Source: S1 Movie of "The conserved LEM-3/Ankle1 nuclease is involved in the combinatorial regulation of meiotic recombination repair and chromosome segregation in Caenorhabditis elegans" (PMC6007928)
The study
The authors work on Caenorhabditis elegans and ask whether the nuclease LEM-3/Ankle1 has a part in processing meiotic recombination intermediates and in meiotic chromosome segregation, alone or together with other DNA repair factors such as the scaffold protein SLX-4.

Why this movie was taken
It is the wild-type reference for a set of recordings that also covers lem-3, slx-4 and lem-3; slx-4 mutants. An embryo is filmed inside the uterus of a live worm paralysed with levamisole and mounted on an agar pad. The worm carries an integrated mCherry::H2B histone fusion, which labels chromatin; it is shown here in greyscale, so bright objects are chromatin or nuclei. Other labelled nuclei of the worm are also in view, and the paper does not identify them. Single panel, spinning-disk confocal, one image every 10 s, 161 frames. No clock or scale bar is visible in the frames seen, and the scale is not given.

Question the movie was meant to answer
How do the chromosomes of a wild-type embryo behave during the first and second meiotic divisions?

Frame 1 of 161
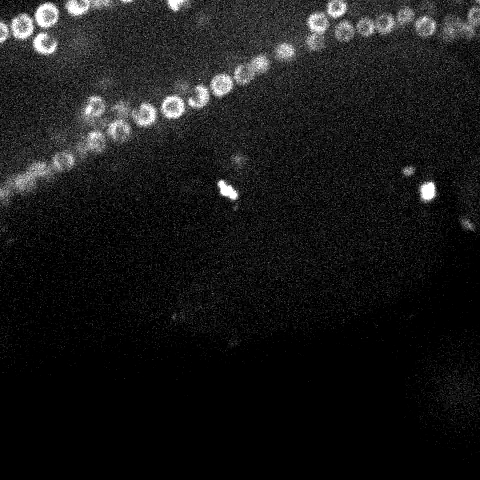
The fertilised C. elegans egg in this worm's uterus still has to finish its maternal meiosis. From other work, its six bivalents, each usually held together by one crossover, line up on a small spindle without centrosomes near the cortex. Anaphase I separates homologues and anaphase II separates sister chromatids, and each division discards one set into a polar body. Clean separation requires recombination intermediates to have been resolved and cohesion to be released in two steps. The study asks whether LEM-3 and SLX-4 help clear such DNA links, and this wild-type embryo sets the standard: do the chromosome sets part without lagging chromatin or bridges?

An egg here appears to hold two chromatin sets side by side: mCherry::H2B marks a short, lumpy, condensed bar and a fainter, blurred neighbour that lies out of the plane. This could be maternal chromatin next to a first polar body, although one frame cannot exclude a metaphase plate beside unrelated chromatin. The compact chromatin mass far from the bar cannot be placed in this egg, because no egg boundary is visible. The round nuclei lined up nearby, with chromatin at their rims, are probably germline nuclei in the adjacent gonad, still with intact nuclear organisation.

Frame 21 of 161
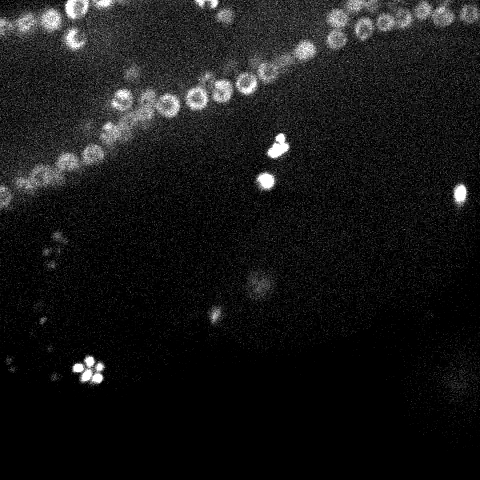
A second, younger egg now shows what are probably the six intact bivalents of meiosis I: about six separate, condensed chromatin bodies form a rosette that comes into view and then keeps its grouping for roughly 100 s. In other work, metaphase I seen along the spindle axis looks like this, so the spindle may be pointing at us, with homologues still joined and anaphase not yet begun. The faint specks nearby could be sperm, suggesting a recently ovulated egg next to the spermatheca.

In the neighbouring egg, the bar rounds up into a compact mass while its faint neighbour comes into focus as a loose cluster of four or five condensed bodies. One set compact and the other loosely spread fits a first polar body beside maternal chromosomes that are not yet aligned for meiosis II. Their near-constant spacing, with no visible bridge, shows no anaphase, and a fine link could lie out of focus.

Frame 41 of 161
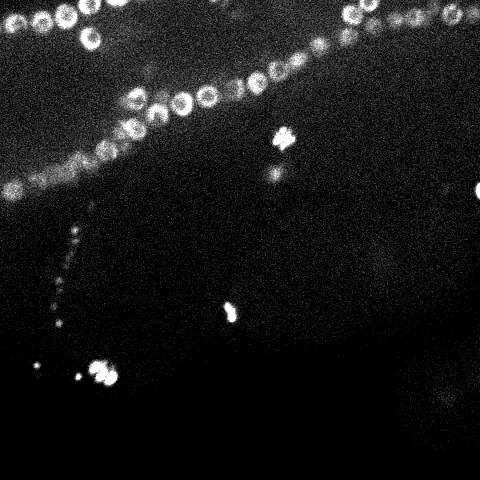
The embryo with two chromatin sets is probably assembling its second meiotic spindle beside the first polar body. The lobed chromatin first packs into parallel rods that look like two blocks, then into a rosette. Since it closes up again, this fits congression or a turning metaphase II plate, not anaphase. The compact neighbour stays put and dims, probably leaving focus.

The six presumed bivalents of the other egg change from a spread rosette to parallel rods, then a tight bunch, so the spindle may be tilting. In other work it turns and shortens just before anaphase I, but no homologue sets have parted here. The row of specks probably marks sperm around the egg.

A third, older embryo is in view: a faint, decondensed nucleus leaves condensed chromatin, probably polar bodies, at one end of it and more than doubles its distance from them, fastest at the end. This resembles a maternal pronucleus, which dynein draws along sperm-aster microtubules toward the paternal one; its partner is not resolved. The large dim glow beyond lies across a dark gap, so it belongs to another embryo.

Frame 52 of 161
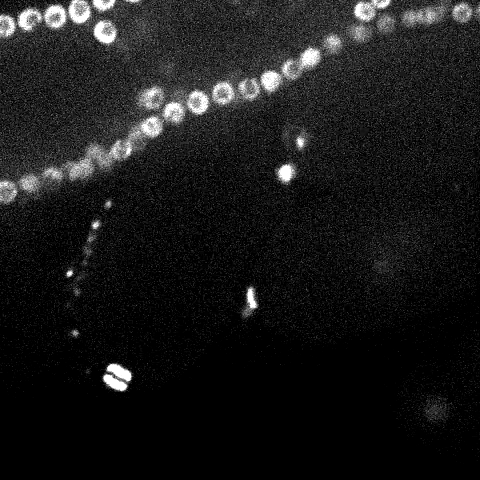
The younger egg enters anaphase I: its bivalents are coming apart into two homologue sets. The chromatin first holds as parallel rods, as expected of bivalents lined up along the spindle and seen side-on. A gap then begins to cross the rods, and within about 40 s two compact plates face each other. In other work, separase opens this split by cleaving cohesin on the chromosome arms beyond the crossover, where Aurora B (AIR-2) marks it, while cohesion between sisters is kept for meiosis II. This narrow, fairly even gap suggests near-synchronous release, with no obvious bridge or laggard, but it is too early to call segregation clean. The earlier tilt reading gains support.

In the neighbouring embryo, the rosette breaks up and fades as its compact partner brightens. Its sister chromatids could be parting along our line of sight in anaphase II, but the opposite brightness changes fit a focus shift as well, so that division is unresolved.

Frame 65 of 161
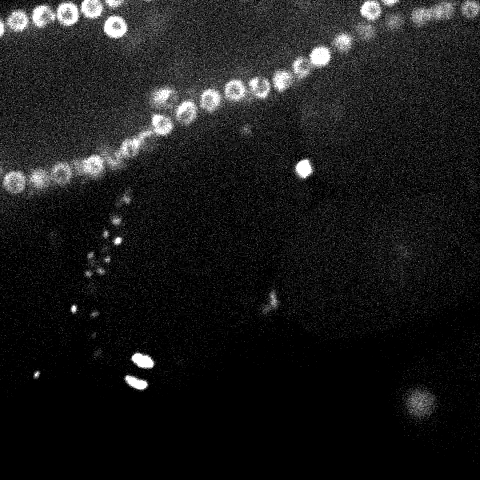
The egg in meiosis I is now in full anaphase I. Its two homologue sets part in parallel and roughly double their spacing in 130 s, slowly at first, faster midway, then easing again. Each set tightens into a compact plate and the space between stays dark, with no laggard or bridge visible in this plane. That is the behaviour expected when every crossover link has been resolved, though a fine thread with little histone could escape detection.

In other work, this acentrosomal spindle moves homologues mostly without kinetochore pulling: the chromosomes first approach the shortened poles, then central-spindle microtubules growing between the sets push them apart. The widening gap here fits that second phase, but microtubules are unlabelled. One set is presumably bound for the first polar body; no extrusion is visible yet.

In the neighbouring embryo, the fading partner gives way to a faint, broader glow while the compact mass persists. Its chromatin may be decondensing after anaphase II or may only have left focus. In the embryo whose pronucleus migrated, a compact bar of chromatin flares within a diffuse halo from about 20 s, probably condensed chromosomes approaching the first mitosis, seen faintly. The specks rearrange beyond the shared drift, as crawling sperm would.

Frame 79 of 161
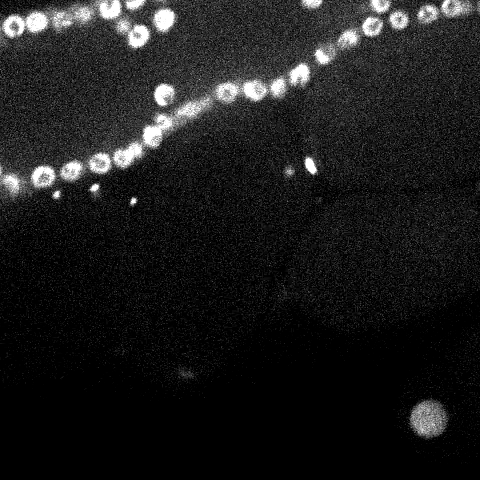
The egg in meiosis I appears to have finished most of its separation. Over the first 70 s its two homologue sets part only about a tenth further and then hold, so anaphase B has probably plateaued, while the axis between them swings as if the spindle or egg is rotating. The set nearer the egg's edge shrinks from view first and is probably the one bound for the polar body. No lagging chromatin or bridge shows before both sets blur and nearly vanish. The gonad nuclei change and the sperm column gives way to a few sperm along the gonad border in the same frames, so the egg or the plane has shifted; chromatin is not lost, and extrusion is not shown.

The neighbouring embryo's compact mass now lies on the dark border between that embryo and the meiotic egg, still condensed, as expected of a polar body. A small faint body beside it lies on the meiotic egg's side of the border, far from the spindle, and could be that egg's sperm DNA.

The oldest embryo's dim glow resolves into a round, evenly labelled, decondensed nucleus, a pronucleus or a blastomere in interphase. Its apparent growth could reflect histone import and swelling, but also sharper focus.

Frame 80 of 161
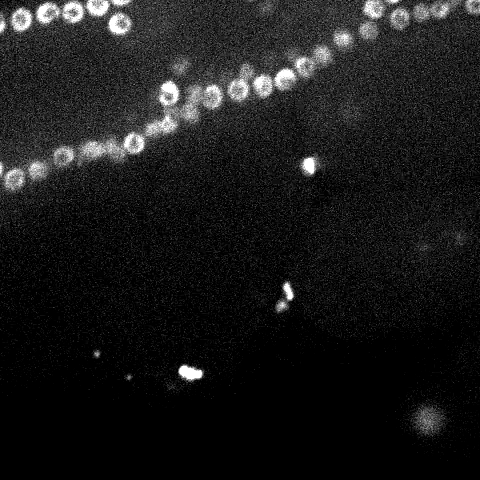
Nothing here shows that meiosis itself advanced, but the uterus is being reshaped. Within 10 s the gonad border bows outward beside the place the sperm column had occupied, and the sperm that lay along it are gone from view. That is what an egg pushing in from the spermatheca would do, although none of its chromatin is visible and the plane of view changes as well.

The meiotic egg's chromatin returns to focus as a bright, lobed mass where its inner homologue set was last seen, with a faint partner toward the egg's edge. The bright mass is therefore probably the retained set, and the partner the set bound for, or already in, the first polar body. At the end of the embryo whose pronucleus migrated, a narrow plate lies against a dimmer, rounder body. Both are probably that embryo's polar bodies, and their contact should not be read as a bridge.

On the neighbouring embryo's border, the compact mass looks broader and its small companion is gone from the plane. A faint round glow appears inside that embryo, perhaps its forming pronucleus. The oldest embryo's nucleus blurs without moving, which fits defocus rather than envelope breakdown.

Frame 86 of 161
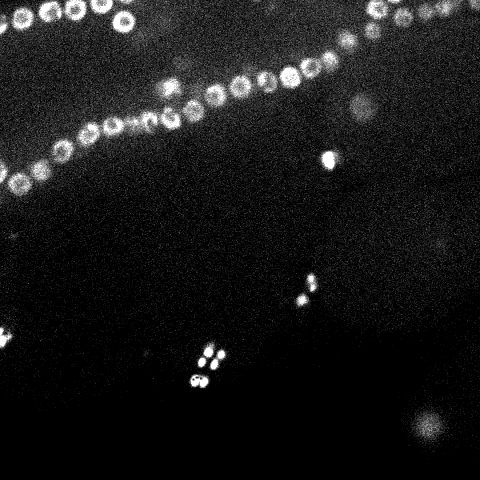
In the younger egg, condensed chromatin that looked like one lobed mass now resolves into separate bodies. The mass narrows to a bar, splits into two lobes by 30 s, and shows four discrete bodies by 50 s. Their faint partner brightens into a two-lobed body, while the distance between the two groups hardly changes. That fits a retained set loosening before or during assembly of the second spindle, with the partner, on the side toward the egg's edge, perhaps the first polar body. Spindle rotation or focus could also expose already separate chromosomes. The split alone is not anaphase II. Pinpoint dark spots in the partner are probably detector saturation, not gaps in the chromatin.

Another egg has probably just been ovulated behind it: the gonad keeps bowing outward, the younger egg is pushed along, and condensed chromatin enters on the spermathecal side after about 40 s. The two-part group and the compact mass drift together, farther than the gonad, because both sit against the displaced egg; they are probably polar bodies of two different neighbours. Near the compact mass, a round, evenly labelled nucleus comes into focus, probably the neighbouring embryo's maternal pronucleus.

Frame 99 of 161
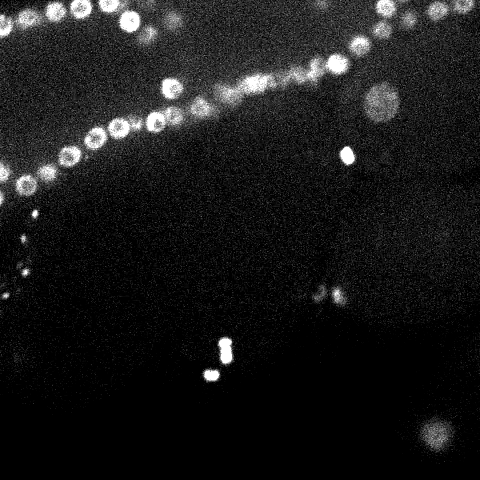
The younger egg is probably congressing its chromosomes into a metaphase II plate. The bodies that were scattered gather into a column within about 70 s, one stays apart for longer, and it joins over the next 40 s to leave a compact two-lobed bar. In other work, acentrosomal microtubule bundles and chromosome-bound motors such as the kinesin KLP-19 drive this alignment, while remaining cohesin holds sister chromatids together. Saturated signal and rotation may exaggerate the merging, but the late arrival of one chromosome favours real movement. Sisters have not parted, so this straggler is not an anaphase laggard.

This settles the earlier doubt: the congressing group is probably egg chromatin, and the compact partner, which stays beside it without joining, the first polar body.

In the neighbouring embryo, the presumed maternal pronucleus brightens and appears to widen by about a third, then holds its size; sharper focus probably contributes. It stays close to the compact polar body at the egg border. The two polar bodies of the pronuclear-stage embryo turn and dim, partly from focus.

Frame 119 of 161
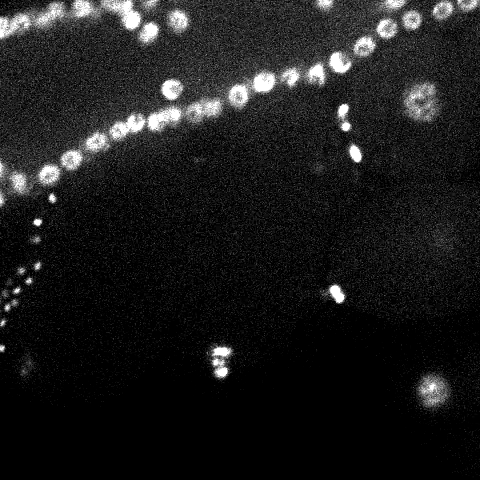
The younger egg's chromosomes hold a compact two-lobed metaphase II arrangement for over two minutes, then open into a rosette of several bodies. Thirty seconds later the egg shows a bar, small bodies beneath it and probably the polar body beyond. The plate may have turned end-on and tilted back; early anaphase II is also possible, but two matching sister sets are not resolved, so the small bodies are not laggards yet.

In the neighbouring embryo, the presumed maternal pronucleus sets off from its polar bodies: after staying near them, it increases its distance from the compact one by about a fifth over the last 80 s, and its chromatin turns patchy. In other work, pronuclei condense their chromosomes while dynein draws them together; no partner is in view. A chromatin crescent appears beside the compact mass on the same egg border and for a moment looks like two bodies. It is probably the second polar body, flattened between eggs and entering the plane.

The oldest embryo's nucleus also turns patchy, as in early prophase, although sharper focus may add texture. Another embryo lies between the two patchy nuclei, so they are not a converging pair.

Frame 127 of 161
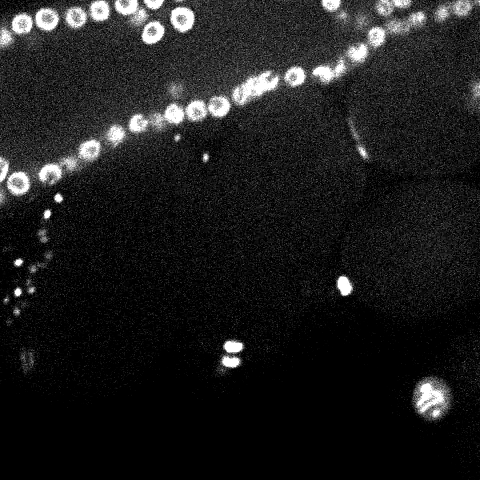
The younger egg is probably in early anaphase II. Its bar and small bodies draw together as they tilt, then resolve into two parallel plates of similar size. Over the next 40 s their gap widens only slightly, and blur still fills part of it, so thin links cannot be judged yet; no distinct bridge or laggard shows. In other work, separase now cleaves the cohesin that SGO-1 and PP2A protected during anaphase I, freeing sister chromatids. A faint body beside the lower plate could be the first polar body, favouring sister sets over egg chromatin paired with a polar body. Yet the plates sharpen during a focus shift, so longer separation must confirm this. A compact speck at the far end of this egg is probably still-condensed sperm DNA.

The newly arrived egg beside the sperm probably enters anaphase I: its faint chromatin cluster becomes a bar, then two thin parallel plates.

The oldest embryo's nucleus condenses its chromatin into thick threads, beginning before the focus shift. Its H2B haze stays contained, suggesting an intact envelope in prophase. In the neighbouring embryo, the maternal pronucleus moves further from its polar bodies and out of view.

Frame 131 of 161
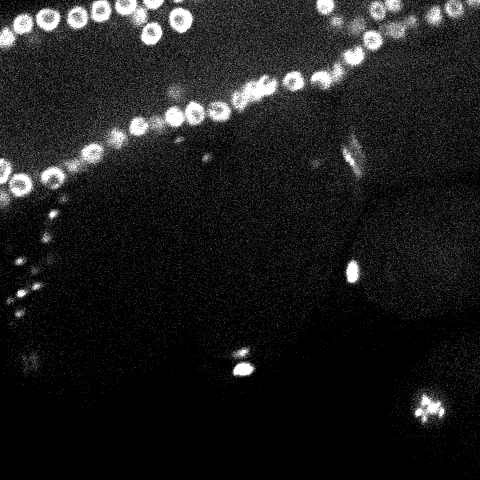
The nucleus in the older embryo probably goes from late prophase into prometaphase, as its envelope becomes permeable. Its chromosomes shorten from long threads into thick, separate bodies, while the H2B haze around them thins by 30 s and is nearly gone at 40 s. In other work, CDK-1 and PLK-1 take apart nuclear pores and lamina, so soluble histone leaks out and spindle microtubules can reach the chromosomes. A slight change of plane at the last frame may exaggerate the loss, but the thinning starts earlier. This supports the prophase reading; the roughly six bodies in one optical slice cannot show whether this is a pronucleus or a blastomere nucleus.

In the younger egg, the two plates stay parallel and separate, with no visible bridge or laggard, and their spacing grows only slightly. That still fits slow, early anaphase II without proving it. The upper plate's abrupt dimming probably reflects tilt or focus, not chromatin loss.

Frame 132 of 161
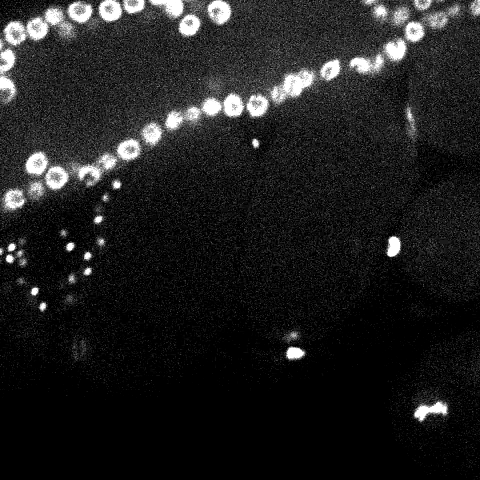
Nothing here shows that meiosis advanced. The worm or stage moved between two images, and the uterus deformed slightly, because the gonad nuclei, sperm and embryos shift by different amounts. The younger egg's two plates travel together and keep the same spacing, parallel and without a visible bridge or laggard. This still fits early anaphase II, but the upper plate remains dim, so its sister chromatids could only be judged in better focus. The sperm become sharper and more numerous, as expected if more of the spermatheca has entered view.

In the older embryo, the rosette of chromosomes is now a two-lobed bar with a narrow waist. Prometaphase chromosomes could be gathering toward a plate, but 10 s is short for this, and the chromatin did not follow its neighbours' shift, so a tilted or different optical slice is at least as likely. The waist is not evidence of an anaphase bridge, since no separation preceded it.

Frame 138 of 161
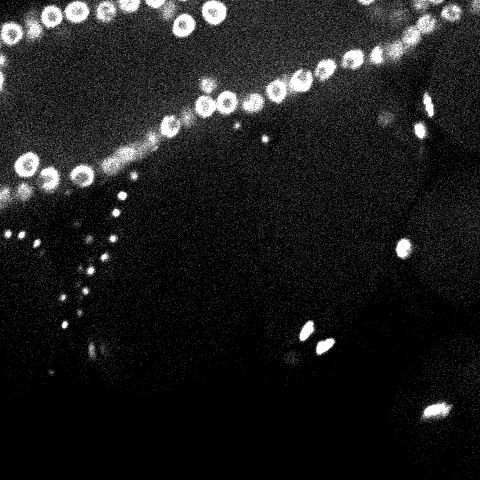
The younger egg is now more convincingly in anaphase II. Its upper plate brightens to match the lower, so the earlier dimming was a focus effect. From 20 s onward, with both sharp, the gap widens by roughly a fifth as their axis turns. No bridge or laggard is visible, as expected if sister cohesion and remaining DNA links have been removed. The faint third body fits the first polar body. At the opposite end of the same egg, the compact sperm DNA begins to swell into a round body about one and a half times its earlier width. In other work, fertilisation happens at the end away from the meiotic spindle (PMC11288632), so this is probably the paternal pronucleus starting to form.

The older embryo's chromosomes probably complete congression: separate bodies gather into a crescent, then a compact bar by 40 s, which persists. In other mitoses, microtubules and motors align chromosomes before separase acts. Neighbouring chromatin stays sharp, favouring real movement, though tilt may contribute.

The faint parallel pair beside the sperm lies in a separate, newer egg. Its plates move slightly further apart, so that egg is probably in anaphase I.

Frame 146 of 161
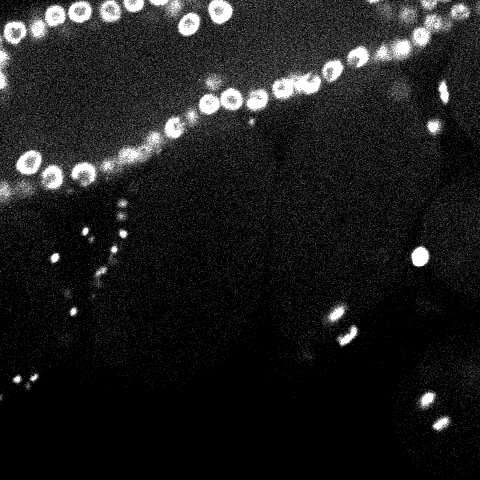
The older embryo's mitotic cell enters anaphase. Its aligned chromosomes shorten into a compact block, then split into two parallel plates about two minutes after the envelope became permeable. Their spacing roughly doubles in the next 20 s and then grows more slowly. In other mitoses, separase cuts the cohesin joining sister chromatids, and in early *C. elegans* embryos, spindle elongation, driven partly by cortical dynein pulling on astral microtubules, does much of the separation. The gap stays dark, without a visible bridge or laggard. A single nucleus reaching anaphase with no partner seen joining it favours a blastomere over a pronucleus, though one plane cannot prove it. This division is therefore not evidence about meiosis.

In the younger egg, the presumed sister sets keep parting for about another minute, by roughly a sixth, reaching about twice their first resolved spacing, and then level off while they turn and one curves. Anaphase II may have plateaued, though tilt could also hide separation. No bridge is visible, and final polar-body extrusion is not shown. At the egg's other end, the presumed paternal pronucleus keeps enlarging despite drifting in and out of focus.

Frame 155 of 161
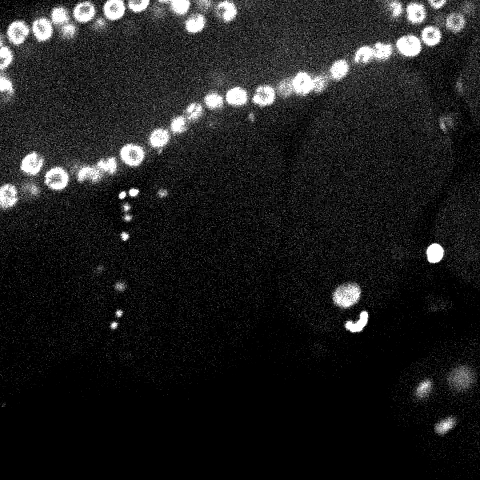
The younger egg leaves meiosis II and gives its two sister sets opposite fates. The inner set swells over about 90 s from a condensed rod to an oval, then to a round, dimmer, granular nucleus, probably the maternal pronucleus. The outer set stays bright, compact and curved, as expected of second polar-body chromatin. Because this close neighbour stays sharp, defocus cannot explain the swelling. In other work, falling CDK-1 activity lets chromatin decondense as an envelope re-forms and nuclear import begins. This outcome supports anaphase II, and exit explains the spacing plateau. No bridge is visible between the sets, but membrane closure is unlabelled.

At the opposite end of the same egg, the presumed paternal pronucleus is round and about twice as wide as the speck it came from, before it leaves focus. Both parental genomes therefore decondense in this cytoplasm within minutes of each other, while the discarded set does not.

In the older embryo, the mitotic sets move further apart, still without a visible bridge. A round nucleus appears alongside, strengthening the blastomere reading. The sets' dimming could be early decondensation or defocus.

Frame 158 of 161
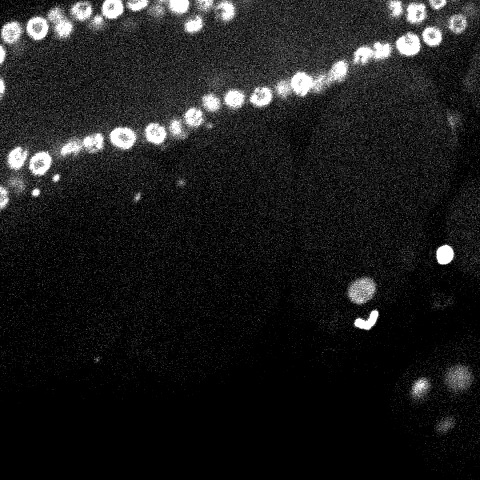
A large body, probably a newly ovulated egg, appears to be pushing into the uterus, although its chromatin is not in view. Within 10 s most of the sperm column disappears, and the remaining sperm show up along the gonad border and far from it, as if swept aside. Over 30 s the nearby gonad bows outward while the egg that has left meiosis II slides away from the sperm. The gonad nuclei stay sharp, which favours real displacement over refocusing. In other work, spermathecal contraction drives an egg into the uterus this way; a levamisole-induced twitch is also possible.

In the displaced egg, the presumed maternal pronucleus becomes rounder and smoother, while its curved polar-body partner stays condensed at nearly the same distance. No bridge is visible between them, so the opposite fates of the sister sets hold up.

In the older embryo, one mitotic set becomes rounder and fuzzier, as in early telophase, while the other mainly dims, which could be defocus.

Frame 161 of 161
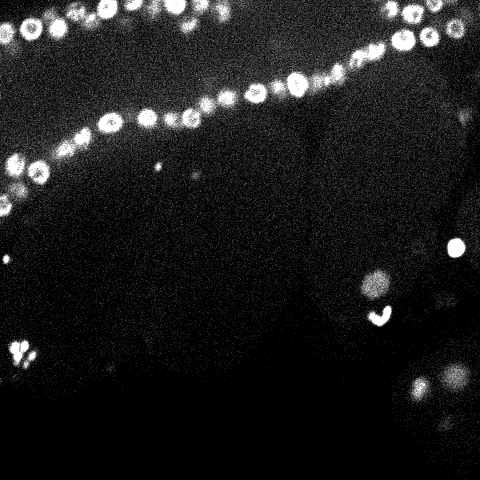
A further egg now brings its own meiotic chromatin into the uterus, which strengthens the ovulation reading over a twitch. Condensed rods appear at the edge of view by 20 s, and 10 s later about six separate bodies form a loose rosette. That count fits six bivalents still joined in prometaphase or metaphase I, before homologues part. The cluster advances faster than the eggs ahead of it are displaced, as expected of an egg being pushed in. The gonad row bows further, and the remaining sperm shift along the incoming egg. The previous egg's chromatin entered in the same way about 12.5 min earlier, so this gonad arm may be ovulating regularly.

The egg that has left meiosis II is carried along without visible change. Its round, evenly labelled maternal pronucleus stays separate from the compact, curved polar-body chromatin, with no bridge between them. This is the clean wild-type outcome to compare with the mutants, though fine threads and final extrusion remain unseen.

In the older embryo, one mitotic set fades while the other stays compact, so defocus is likely.

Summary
*C. elegans* eggs complete maternal meiosis in the uterus, each division keeping one chromosome set and discarding the other. At about 3 min, the egg followed here showed about six condensed bodies, probably bivalents. Homologue sets parted from about 8 min and had roughly doubled their spacing by 10:40; separation then plateaued. While another egg was probably ovulated behind it (near 13–14 min), the retained set returned to view beside the likely first polar body and gathered by 16:20 into a presumed metaphase II plate. Two parallel plates appeared by about 20:30 and doubled their spacing by 23:50. Between about 24:10 and 25:40 the inner set swelled into a probable maternal pronucleus, while the outer stayed compact, like polar-body chromatin. At the egg's other end, a compact speck, probably sperm DNA, swelled from about 22:10 into a likely paternal pronucleus.

The uterus holds a developmental series. The next egg up reached meiosis II and formed a pronucleus, another showed pronuclear migration and then condensed chromatin, and in the oldest a cell lost its contained histone haze near 21:40 and entered anaphase by about 24 min, probably as a blastomere in mitosis. In other work, resolved crossovers and stepwise cohesin removal allow such meiotic separations; these molecules are unlabelled here.

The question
The movie answers this for one embryo. Wild-type homologue sets separate as compact, parallel plates (frames 52–65), and presumed sister sets do likewise (123–144), without a visible bridge or laggard in either division. The same marker shows chromatin strands between sets in the lem-3; slx-4 recording, so their absence here is informative. Opposite fates of the sister sets (146–161) support completed meiosis II. The disturbance at frames 79–80 interrupts the record, but the retained set reappears where it was last seen, with a partner on its outer side, so following one egg through both divisions is well supported. Polar-body extrusion is unlabelled and was not seen. Thin, histone-poor or out-of-plane links could be missed. One wild-type recording cannot show what LEM-3 or SLX-4 does.

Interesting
1. Presumed sister sets behave oppositely although close together: one decondenses while the other stays compact, as the distant sperm DNA also decondenses (frames 134–161). Sharing the egg cytoplasm seems to matter more than position; polar-body chromatin may lack access to nuclear-import factors or cytoplasmic exit signals. I am confident of the difference, less of its cause. Membrane, lamin and nuclear-import reporters would test it.

2. One chromosome body joins the presumed metaphase II plate later than the others (86–99). Alignment may tolerate stragglers, with anaphase waiting for them. Confidence is low to moderate, because rotation and saturation may contribute. Volumetric imaging with tubulin and kinetochore markers, with and without checkpoint protein MDF-1, would test this.

3. Successive eggs run about 12.5 min apart: chromatin enters on the spermathecal side near frames 84 and 159, each time as the sperm column is swept away and the gonad bows outward, and the next egg's faint homologue sets part near frame 126, 75 frames after the followed egg's. Confidence is moderate, with only two entries seen. Ovulation may thus set the spacing of meiotic stages along the uterus. Longer recordings with oocyte-membrane and spermatheca markers, with and without levamisole, would test this.

